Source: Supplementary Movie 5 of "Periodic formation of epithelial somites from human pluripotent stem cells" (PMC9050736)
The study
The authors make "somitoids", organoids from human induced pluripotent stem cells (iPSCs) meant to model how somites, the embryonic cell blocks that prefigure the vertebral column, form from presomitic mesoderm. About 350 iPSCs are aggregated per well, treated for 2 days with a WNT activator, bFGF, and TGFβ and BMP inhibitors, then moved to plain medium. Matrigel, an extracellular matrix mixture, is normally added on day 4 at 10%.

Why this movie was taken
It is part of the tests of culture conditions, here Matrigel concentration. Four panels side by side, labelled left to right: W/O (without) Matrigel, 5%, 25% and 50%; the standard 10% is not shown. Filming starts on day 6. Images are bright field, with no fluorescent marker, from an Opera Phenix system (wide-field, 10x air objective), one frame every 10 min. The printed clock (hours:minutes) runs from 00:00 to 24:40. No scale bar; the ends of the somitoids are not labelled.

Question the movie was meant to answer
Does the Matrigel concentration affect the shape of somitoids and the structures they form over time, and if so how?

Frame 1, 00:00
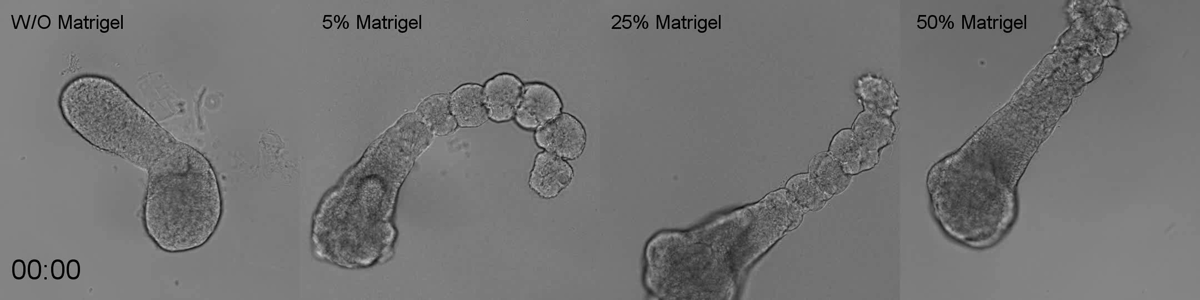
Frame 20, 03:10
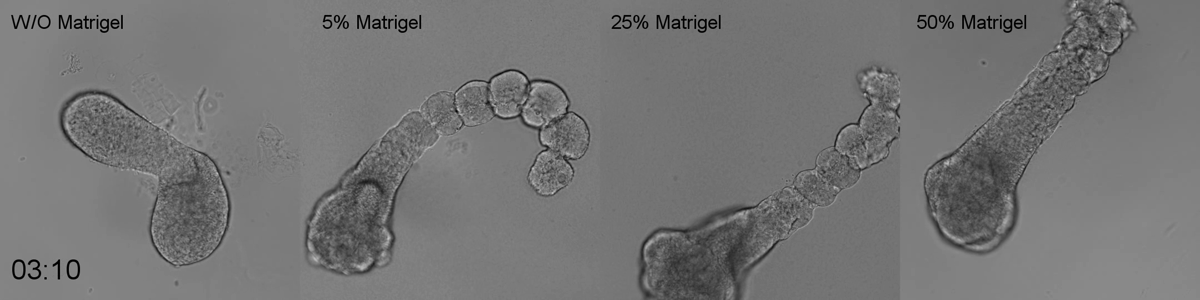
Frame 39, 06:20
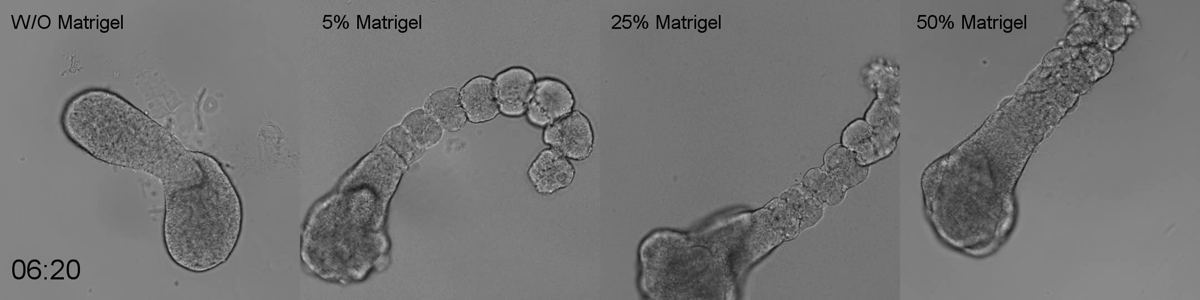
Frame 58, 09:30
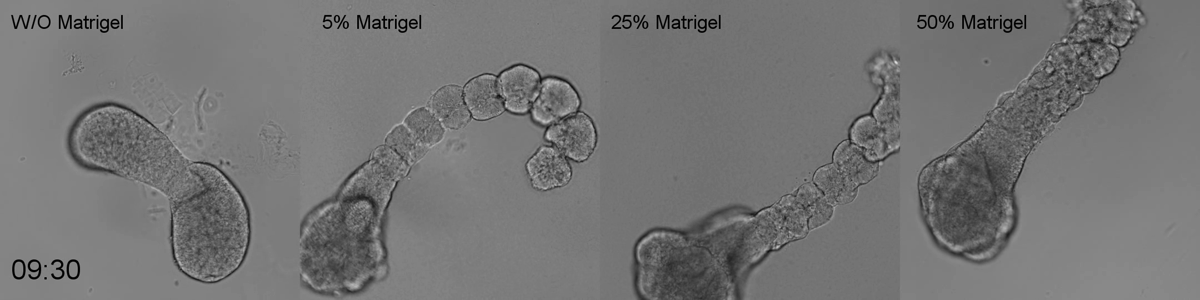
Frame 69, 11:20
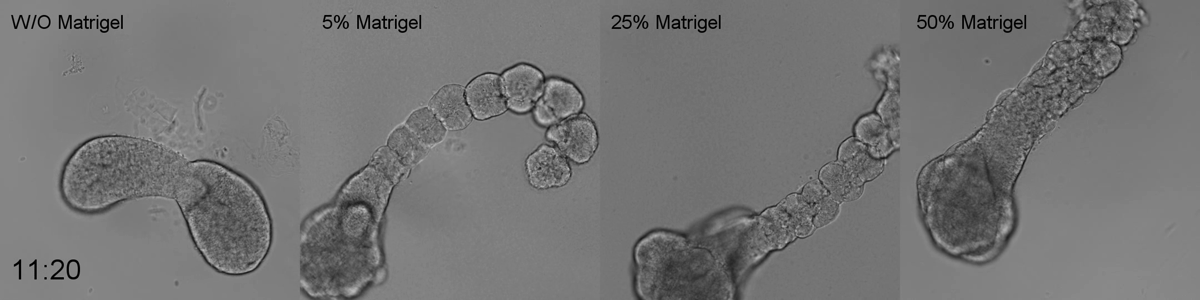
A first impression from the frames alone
A maturation front sweeps down the 50% stem and makes many small units without clear transverse boundaries. Seen: fine-textured stem turns coarse progressively toward the bulb. Small clusters lie several abreast behind the front, and the units near the far end look larger. Established: mesoderm can form grape-like clusters of somites without a working clock prepattern. Inference: the timing of epithelialization may be separable from the mechanism that sets one unit per axial level. Clusters may also coarsen by merging as they age.

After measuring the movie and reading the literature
Grape-like somites appear progressively in dense gel
In the only organoid filmed in 50% Matrigel (1 of 1), a wide, smooth stem turned from its old end towards its bulb into many small clusters lying side by side, the 'bunch of grapes' shape that the authors already report for this very panel.

Somites normally bud one by one, or in pairs, from unsegmented mesoderm. In the single 50% Matrigel panel the first reader saw instead a wide stem that coarsens progressively into many small units. What the reader infers from this, that timing is separable from partitioning, could not be tested: no clock reporter or 3D view exists for this sample, and there is no replicate.

The observation itself holds in 1 of 1 organoids. The stem is smooth near the bulb at first and coarse almost to the bulb after a day. The tissue slides outwards, so I followed points by optical flow. They became coarse in order from the old end: about 5-7 h for points 60-90 px from the neck, 11 h at 45 px, 18-19 h at 15-30 px, 24 h at the neck. Non-overlapping windows in three texture bands at three thresholds agreed, rho -0.82 to -0.98 in 9 of 9, although some neighbours swap order. Background and bulb texture stayed constant. Behind the front several rounded units lie across the width; some partial transverse grooves appear late.

Merging is not shown. Two of two far-end spheres enlarged, but no two units fused in the crops followed. Somites at 10% enlarge too.

Controls narrow the claim. The texture measure also rises in 5% and 25% tissue, so it reports maturation in general. Edge lobes about 30 px apart suggested hidden segments, but random outlines give the same spacing; hidden segments stay possible. Width alone is a poor cause: a paired 10% somitoid of about equal width, if the fields of view match, still makes one pair per level.

The best reading is that mesoderm still matures from the old end to the bulb, but in dense gel cells at one level fail to gather into one or two large somites. That the gel is the cause is inferred. Dying cells are unlikely, since the paper's 50% samples stain as epithelium.

The paper already makes the main point, describing small somites arranged like a bunch of grapes and citing this panel. Supplementary Fig. 14a, with its snapshots, was not available. Grape-like somites are also known in organoids without an axis. What remains is the measured order of the change in one organoid, which sequential somite formation would lead one to expect; hence the low score. A HES7 reporter with apical markers in replicate 50% somitoids would decide the rest.

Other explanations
1. Ordinary segments or pairs hidden by overlap: about 25%. For: edge lobes and late partial grooves. Not decided by: lobe spacing near 30 px, since random outlines through the same filter give 31 +/- 12 px; left-right register r -0.21 to 0.47, with one of ten time points (0.47) just outside the null's 5-95% range of -0.46 to 0.46. Needs 3D.
2. Stem width alone, not the gel, gives many units abreast: about 7%. Against: the one paired 10% somitoid measured has a stem of about the same width (63-65 px after scaling, against 59-68 px at 50%) and still makes one pair per level. This assumes both panels show the same field of view; without that scaling the 10% stem is wider still in pixels. n = 1 against 1.
3. Dying cells or surface matrix: about 5%. For: a few bright granules at the edge. Against: outlined units persist for hours and ride with the tissue; stained 50% samples are epithelial.
4. Focus or display artefact: below 3%; background and bulb constant.

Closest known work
NEAREST: PMC9050736 (source, opened): same panel, same 'bunch of grapes' reading. Left as new: only the measured direction and order of the change in one organoid, and enlargement of two units.
PMC8906808 (opened in passages): human paraxial mesoderm organoids with many rosettes, no head-tail axis, called similar to grape-like somites in Matrigel-embedded mouse gastruloids after WNT/BMP modulation (Veenvliet 2020, known only through this citation). Differs: no axis, cause is signalling and not gel concentration.
PMC10247533 (opened in passages): mouse axial mesoderm rosettes form, expand and coalesce; it cites a wave of fusing rosettes in chick lateral plate. Same idea as front plus coarsening, other tissue.
PMC12516319 (abstract opening in search results only): gels of tuned stiffness separate patterning from morphology in mouse gastruloids.
PMC13555414 and PMC12717004 (opened, keyword passages): no matching case found.
Dias 2014, somites without a clock: from memory, not opened.

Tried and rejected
Edge-lobe spacing as a sign of hidden segments: about 30 px, but random outlines give 31 +/- 12 px; dropped. Left-right register: within the null at 9 of 10 times, 0.47 at frame 76 just outside; dropped.
Texture strength as specific to grapes: 5% units 2.9-7.3 and late 25% tissue 6.7-10.0 overlap with 50% at the end, 5.2-11.4, and one window in the no-Matrigel panel also gave 7.0 against 3.2 early (it may include an outline). It measures maturation and edges, so the side-by-side claim rests on the images.
Autocorrelation length as cluster size: 0.8-2.7 px, dominated by fine granules. At point 8 it rose 1.6 to 2.5, at points 2 and 3 hardly.
Merging: none seen.
Front speed against the 5 h clock: no scale bar and threshold-dependent, not claimed.

